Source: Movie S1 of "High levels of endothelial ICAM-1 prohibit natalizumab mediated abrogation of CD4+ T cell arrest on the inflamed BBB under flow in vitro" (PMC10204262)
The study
The authors perfuse human CD4+ T cells over laboratory models of the human blood-brain barrier and test how natalizumab, an antibody that blocks α4-integrins, and an antibody that blocks β2-integrins affect the interaction of the T cells with the endothelium.

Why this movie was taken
It compares antibody treatments on one barrier model, brain-like endothelial cells (BLEC, derived from human cord-blood CD34+ stem cells), stimulated with TNFα and IFNγ. Human Th1* cells were pre-incubated with antibody, then perfused over the BLEC layer. Four panels, left to right: isotype control antibody; bivalent natalizumab (bNTZ); monovalent natalizumab (mNTZ); bNTZ plus β2-integrin-blocking antibody. Phase contrast only, no fluorescent marker shown. The yellow arrow gives flow direction (leftward). The clock is minutes:seconds, 00:00 to 14:00: 4 min of accumulation at low shear (0.1 dyn/cm²), then 10 min at physiological shear (1.5 dyn/cm²). The methods give one image every 5 s for BLEC. Scale bar 100 µm.

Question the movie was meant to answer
Does each antibody treatment change how many T cells arrest on the stimulated endothelium under flow, and what do the cells do there?

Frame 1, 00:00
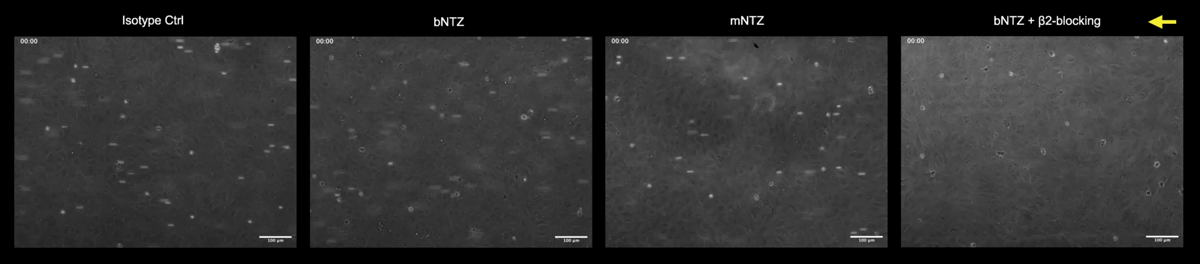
A confluent layer of human brain-like endothelial cells forms the floor of the flow channel and stands in for an inflamed blood-brain barrier. TNFα and IFNγ are known to raise endothelial VCAM-1 and ICAM-1. Th1* cells normally use α4β1-integrin on VCAM-1 and the β2-integrin LFA-1 on ICAM-1 to slow down and arrest against shear, and then use mainly LFA-1 and Mac-1 to polarise, crawl and look for a place to cross. Natalizumab removes the α4 route, and mNTZ tests whether one-armed binding blocks it as well. Adding the β2 antibody asks whether β2-integrins support the arrest that remains.

At the start of low-shear accumulation, T cells are already passing over the endothelium in the first three panels. Many are drawn out into streaks along the flow axis, because they move during the exposure; the compact, phase-bright ones are slower or briefly held, but one frame cannot show firm arrest. Under bNTZ + β2 block, streaks are nearly absent and only scattered round bodies lie on the monolayer. Several have dark centres and may be endothelial debris or dying cells rather than T cells. This sparseness probably reflects when the T cells arrived, so it says nothing yet about blockade.

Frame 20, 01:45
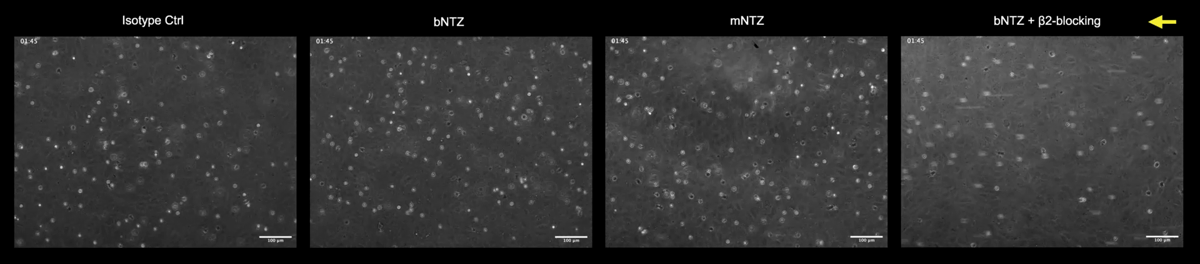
T cells are building up on the inflamed endothelium in the isotype, bNTZ and mNTZ panels. Streaks gave way to compact, phase-bright cells within the first 10 s or so, as the flow slowed, but compact does not yet mean arrested: many drift on from one moment to the next, and by 01:45 only about half hold their place. Roughly 35–65 per field have now stayed put for half a minute, against few at the start. Neither natalizumab format visibly prevents this, so α4-integrin is probably dispensable for capture here, with LFA-1 on ICAM-1 a likely substitute.

Under bNTZ + β2 block, T cells enter within seconds of 00:00 and are plentiful by 00:15, so late delivery explains only the empty first moment. They pass through without settling: dozens are in transit around 00:50, yet the number of bodies holding their place stays near the two dozen already present before they came. This fits failed capture without either integrin. However, streaks of 50–100 µm and longer persist here for most of the interval, while cells in transit elsewhere are hardly smeared, so flow was probably faster in this panel at first, which would itself hinder capture. The dark-centred bodies never move, consistent with debris or cells that were there before.

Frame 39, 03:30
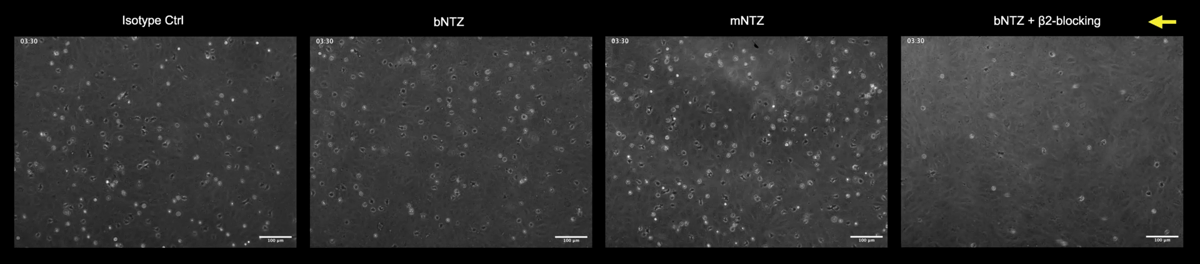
Captured T cells now flatten and change shape on the inflamed endothelium in the isotype, bNTZ and mNTZ panels. Under mNTZ, individual cells hold their place for a minute or more and turn from round and phase-bright to dark-centred, irregular or elongated, as expected when a cell spreads and thins. Roughly 90–100 cells per field now hold their place in each of the three panels, about double the number at 01:45, so arrest and early polarisation proceed at similar levels with α4 blocked, probably through activated LFA-1 gripping ICAM-1 and actin remodelling. Many more cells are still drifting under mNTZ than under isotype or bNTZ, and these make its field look the fullest.

Under bNTZ + β2 block, T cells are lost from view: the many round cells near 02:00–02:30 thin out to a scattered few by 03:30, while shear is still low. They pass through without firm bonds as supply tapers, leaving only a handful of newly held cells, so β2-integrins appear to sustain the arrest left under natalizumab.

Most bodies that remain were already there at 00:00, before T cells entered this field, so they were not captured in this run. Attached T cells also become dark-centred, so position history separates the two groups better than appearance.

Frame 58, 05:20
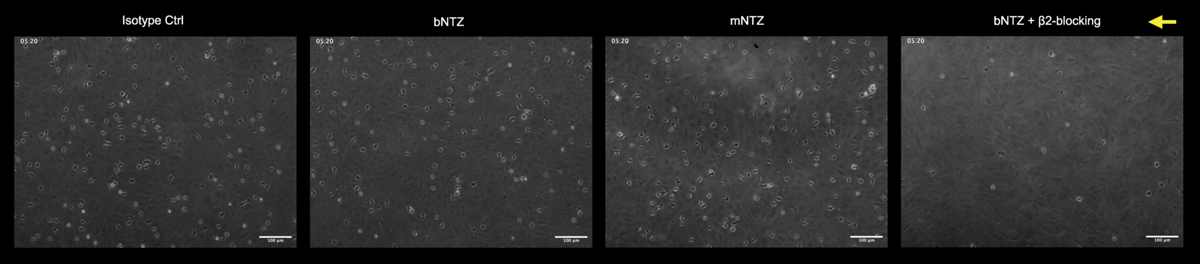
Physiological shear, on from 04:00, now tests which T cells have firm bonds, and it removes the loosely held ones. A wave of streaks crosses the first three panels between about 04:05 and 04:30, first under mNTZ, and is probably a mix of cells that were still drifting, detaching cells and cells flushed from upstream. About three-quarters or more of the T cells that had held still for the last half-minute of low shear keep their place, against roughly a third of those still on the move. Retention is much alike under isotype and both natalizumab formats, so α4-blocked cells can resist this shear, probably through high-affinity LFA-1 on ICAM-1 tied to actin. The loss looks greatest under mNTZ because it had the most drifting cells.

Under bNTZ + β2 block, the few T cells show weaker grip. One slips downstream and is gone by 04:00, before the rise; another slides nearly 30 µm and is lost by 04:30; a third creeps a similar distance and is lost by 04:55. A body present since 00:00 also slips several micrometres and goes. At least two captured cells stay, and one of them elongates, so some T cells grip by another ligand or through incomplete blockade. Because the count was already low before the step, most of the deficit arose during accumulation rather than from shear detachment.

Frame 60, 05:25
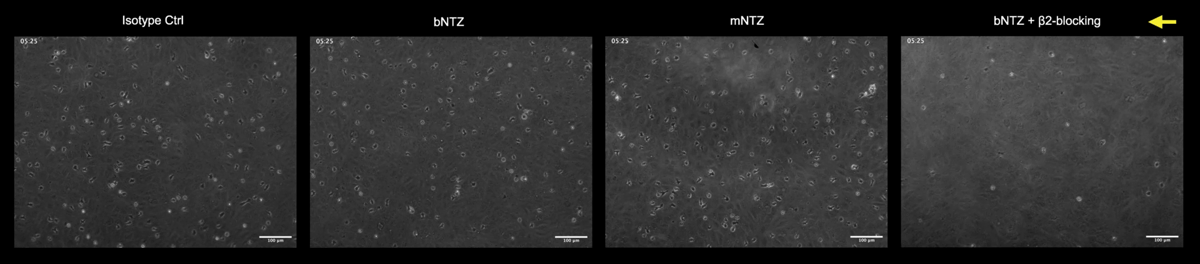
The T cells still attached hold against physiological shear over these 5 s: the same cells stay in place in the isotype, bNTZ and mNTZ panels, with no clear detachment or new arrival. This supports firm arrest under either natalizumab format, since a rolling or freely carried cell would have shifted visibly downstream. It does not rule out crawling: T cells on inflamed endothelium typically move several micrometres per minute, so 5 s gives under about a micrometre, too little to see here.

Under bNTZ + β2 block, the few remaining round bodies also keep their positions, so whatever holds them withstands this shear. Their dark centres fill in and the endothelial texture softens together across the panel, which indicates a focus shift rather than T cells rounding up or endothelium changing shape. That is a further reason not to use dark centres alone to tell spread T cells from debris.

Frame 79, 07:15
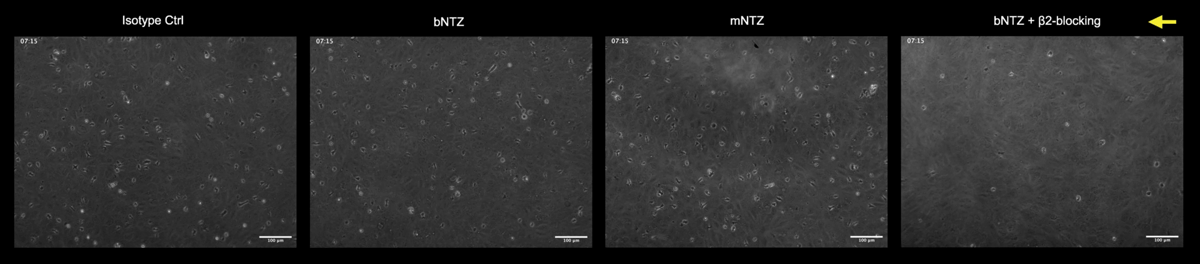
The T cells attached to the inflamed endothelium now mostly stay arrested under physiological shear and continue to change shape. In the isotype, bNTZ and mNTZ panels, most move by only a few micrometres or less over nearly two minutes; a few per cent shift by about a cell diameter, and there is no common drift upstream or downstream. They therefore seem to probe in place more than crawl. No new wave of streaks appears. In some cells the bright outline dims and collapses at the same spot, in places leaving a thin, dark profile. T cells that slip under an endothelial layer are known to change phase brightness in this way (PMC6527389), so some have probably begun to cross, although spreading alone could look similar.

Under bNTZ + β2 block, one bright, compact body becomes irregular, then dark-centred, without moving downstream. It dims more than its neighbours, so focus alone is an unlikely cause. It has been there since 00:00, before T cells entered this field, so it may be a cell rounded up on the monolayer rather than a captured T cell. A second body of the same age creeps about 7 µm downstream, as if its hold is slipping. The others stay fixed, and no T cells visibly join them.

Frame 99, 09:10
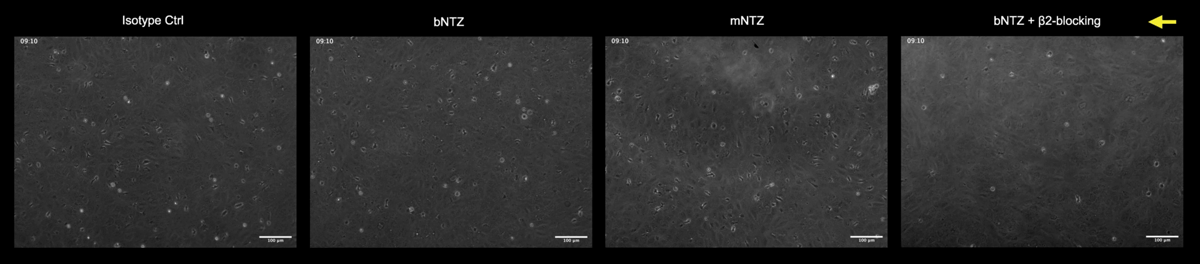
T cells on the inflamed endothelium now probably cross it under isotype, bNTZ and mNTZ. The clearest case is under mNTZ: a round cell turns half bright and half dark, then within about a minute becomes a flat, wholly dark, elongated profile about 25 µm long at the same spot, where none was before, and a neighbour does the same. This is the look expected of a T cell sliding beneath the endothelium, although extreme flattening on top cannot be excluded. Nearly all losses in these panels are gradual and in place, with only a few abrupt disappearances, so shear detachment contributes little. Because cells fade this way under both natalizumab formats as well as isotype, α4-integrin is probably not essential for this stage.

Under bNTZ + β2 block, the few remaining bodies neither leave nor fade away, and they shift by no more than a few micrometres in almost two minutes. One body loses its dark centre and becomes compact, and another elongates slightly, both in place. Attached T cells in the other panels also move only about 2 µm in this time, so immobility here does not by itself show lost β2-integrin traction. What is missing under double block is the in-place turn from bright to dark, but most of these bodies predate the T cells, so the comparison is weak.

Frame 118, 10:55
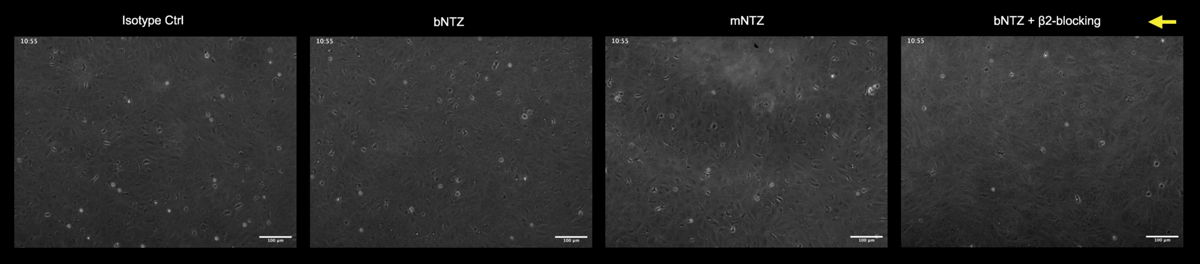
The T cells on the inflamed endothelium keep losing their bright outlines under isotype, bNTZ and mNTZ, again one by one and in place, with no new detachment wave. Dark, elongated profiles formed earlier under mNTZ persist beneath or flat against the monolayer, as expected of cells that have crossed or spread, not of cells washed away. Visible, stationary cells fall to well under half of their number at 05:20 in isotype and bNTZ and to about half in mNTZ. Both natalizumab formats still resemble isotype, so α4-integrin is probably dispensable for these late steps too.

Under bNTZ + β2 block, one body visibly loses its grip. It has sat there since 00:00 and crept downstream slowly; between about 10:30 and 10:55 it rounds up, brightens and slips some 9 µm with the flow, as expected when the last bonds of a cell fail under drag. A captured cell contracts into a small, bright sphere without moving. Another small body dims, broadens and shifts about 5 µm across the flow, but it has done this before and is as old as the recording, so it is probably a loosely tethered cell or debris rocking in place rather than a T cell spreading.

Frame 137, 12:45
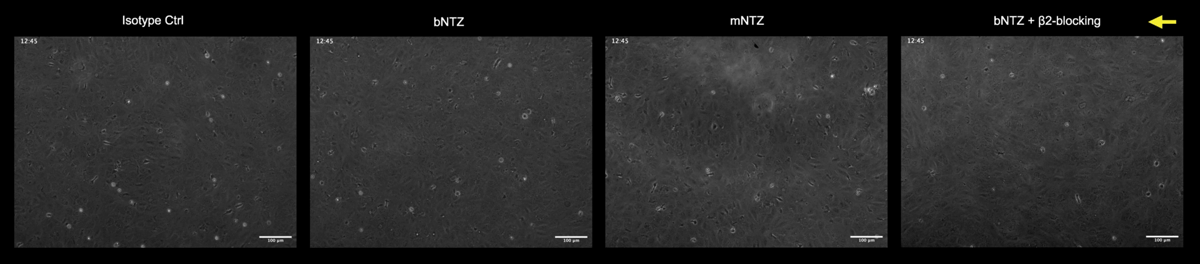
The T cells still attached under isotype, bNTZ and mNTZ remain mostly arrested, and the loss of bright outlines slows, with few more fading and no detachment wave. Most cells able to flatten or cross have probably done so. Under either natalizumab format, attachment has therefore lasted nearly nine minutes at physiological shear, which supports β2-integrin-mediated arrest, although this panel comparison cannot identify the ligand.

Under bNTZ + β2 block, the body that had rounded up and slipped downstream disappears between 10:55 and 11:00 while its neighbours stay sharp and fixed. Loss within a single 5 s step, after creeping with the flow, marks it as shear detachment. It had been attached since 00:00, before T cells entered this field, so it may not be a T cell; but it shows what detachment looks like, and the gradual fading in the other panels is different. A captured T cell that had contracted to a bright sphere now shrinks and fades steadily where it sits, as a dying or disintegrating cell would, though a slow crossing is possible. The small tethered body turns compact and bright again. Most others keep their place and shape.

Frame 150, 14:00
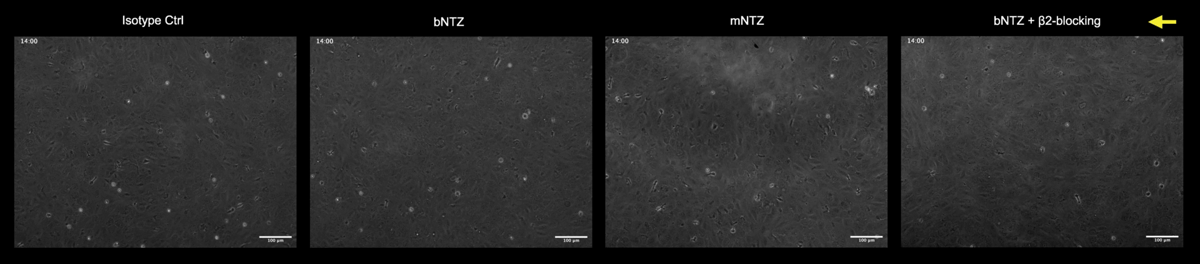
The system has nearly reached a steady state: most T cells and other bodies still visible on the inflamed endothelium stay put under physiological shear until the movie ends, and only a few more fade. Under isotype, bNTZ and mNTZ, the bright cells that remain are stationary and have not flattened or turned dark; they could be firmly arrested, inactive or dying. Under bNTZ + β2 block, the captured cell that was shrinking dwindles to almost nothing without leaving its spot. In the last step before 14:00 a body present since 00:00 rounds up and jumps about 6 µm downstream, so its grip is failing even now. The rest keep their place. Immobility is therefore shared by cells with and without available β2-integrins and says little about traction.

The stronger evidence remains the failure to accumulate T cells when both integrin families are blocked, against plentiful arrest under either natalizumab format. This supports β2-integrins, probably LFA-1 on ICAM-1, as sufficient for capture without α4. The final visible counts differ less, because most adherent T cells have faded in place in the first three panels, many probably by crossing or flattening, while nearly all the bodies under double block were there from the start.

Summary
Cytokine-stimulated endothelium captures Th1* cells from flow, and integrin bonds must then hold them against shear. During accumulation at low shear (00:00–04:00), streaks gave way to compact, drifting cells within about 10 s under isotype, bNTZ and mNTZ, and arrested cells then built up to roughly 90–120 per field; some flattened by 03:30. Under bNTZ + β2 block, T cells arrived by 00:15 and were numerous for two minutes but drifted through; only a handful were held, besides about two dozen bodies already present at 00:00.

Physiological shear from 04:00 swept away mainly the cells still drifting, most under mNTZ, while about three-quarters or more of the arrested cells stayed in all three panels. From 05:20 T cells faded one by one, fastest from about 07:15 to 10:55, nearly always gradually and in place; some turned into flat, dark, elongated profiles, the look of diapedesis. They crawled little. Under double block, the old bodies mostly stayed to 14:00, but one crept downstream and detached at 11:00. LFA-1 on ICAM-1 is the likely α4-independent route, but no molecule is visible here.

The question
Largely answered by comparison. Neither natalizumab format visibly prevents arrest: stationary T cells number about the same under isotype, bNTZ and mNTZ at 03:30, hold equally well through the shear step, and later fade in the same way. A modest reduction cannot be excluded from one field each. Adding β2 block leaves almost no net gain of arrested cells, and the deficit arises before the shear step. β2-integrins therefore probably support the arrest that remains without α4. This movie has no β2-block-only panel. In the authors' movie on another barrier model (EECM-BMEC-like cells), β2 block alone lets labelled T cells accumulate at low shear but nearly all are lost at physiological shear, while most bNTZ-treated cells hold; this favours β2 dominance there. On HBMEC, in a third movie, many double-blocked cells still hold, so dependence varies with the endothelium. Longer streaks under double block suggest faster flow at first, and its supply ended early, so part of the deficit may be technical. Crossing is probable but not proven in phase contrast.

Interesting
1. T cells turn from bright to dark in place under mNTZ, and fade similarly under isotype and bNTZ, between 07:15 and 10:55. This is probably diapedesis continuing without α4. Confidence is high that the loss is gradual rather than shear detachment, moderate that it is crossing. Labelled T cells, an endothelial junction marker and confocal z-stacks would separate crossing from flattening.

2. mNTZ holds the densest T cells at 03:30, then visibly loses many after the shear rise. The excess is cells still drifting; arrested cells are as numerous and as well retained as under bNTZ. Higher input is the simplest reason; weak residual α4 tethering by monovalent binding is possible. Confidence is moderate. Matched input and α4 occupancy measurements would test this.

3. Most bodies under double block were there at 00:00, before T cells entered the field. They are probably cells rounded up on, or dying in, the monolayer, or T cells from earlier handling, and they inflate any endpoint count. Confidence is high for their age, low for their identity. Imaging before perfusion, with CD45 and annexin V labelling, would identify them.

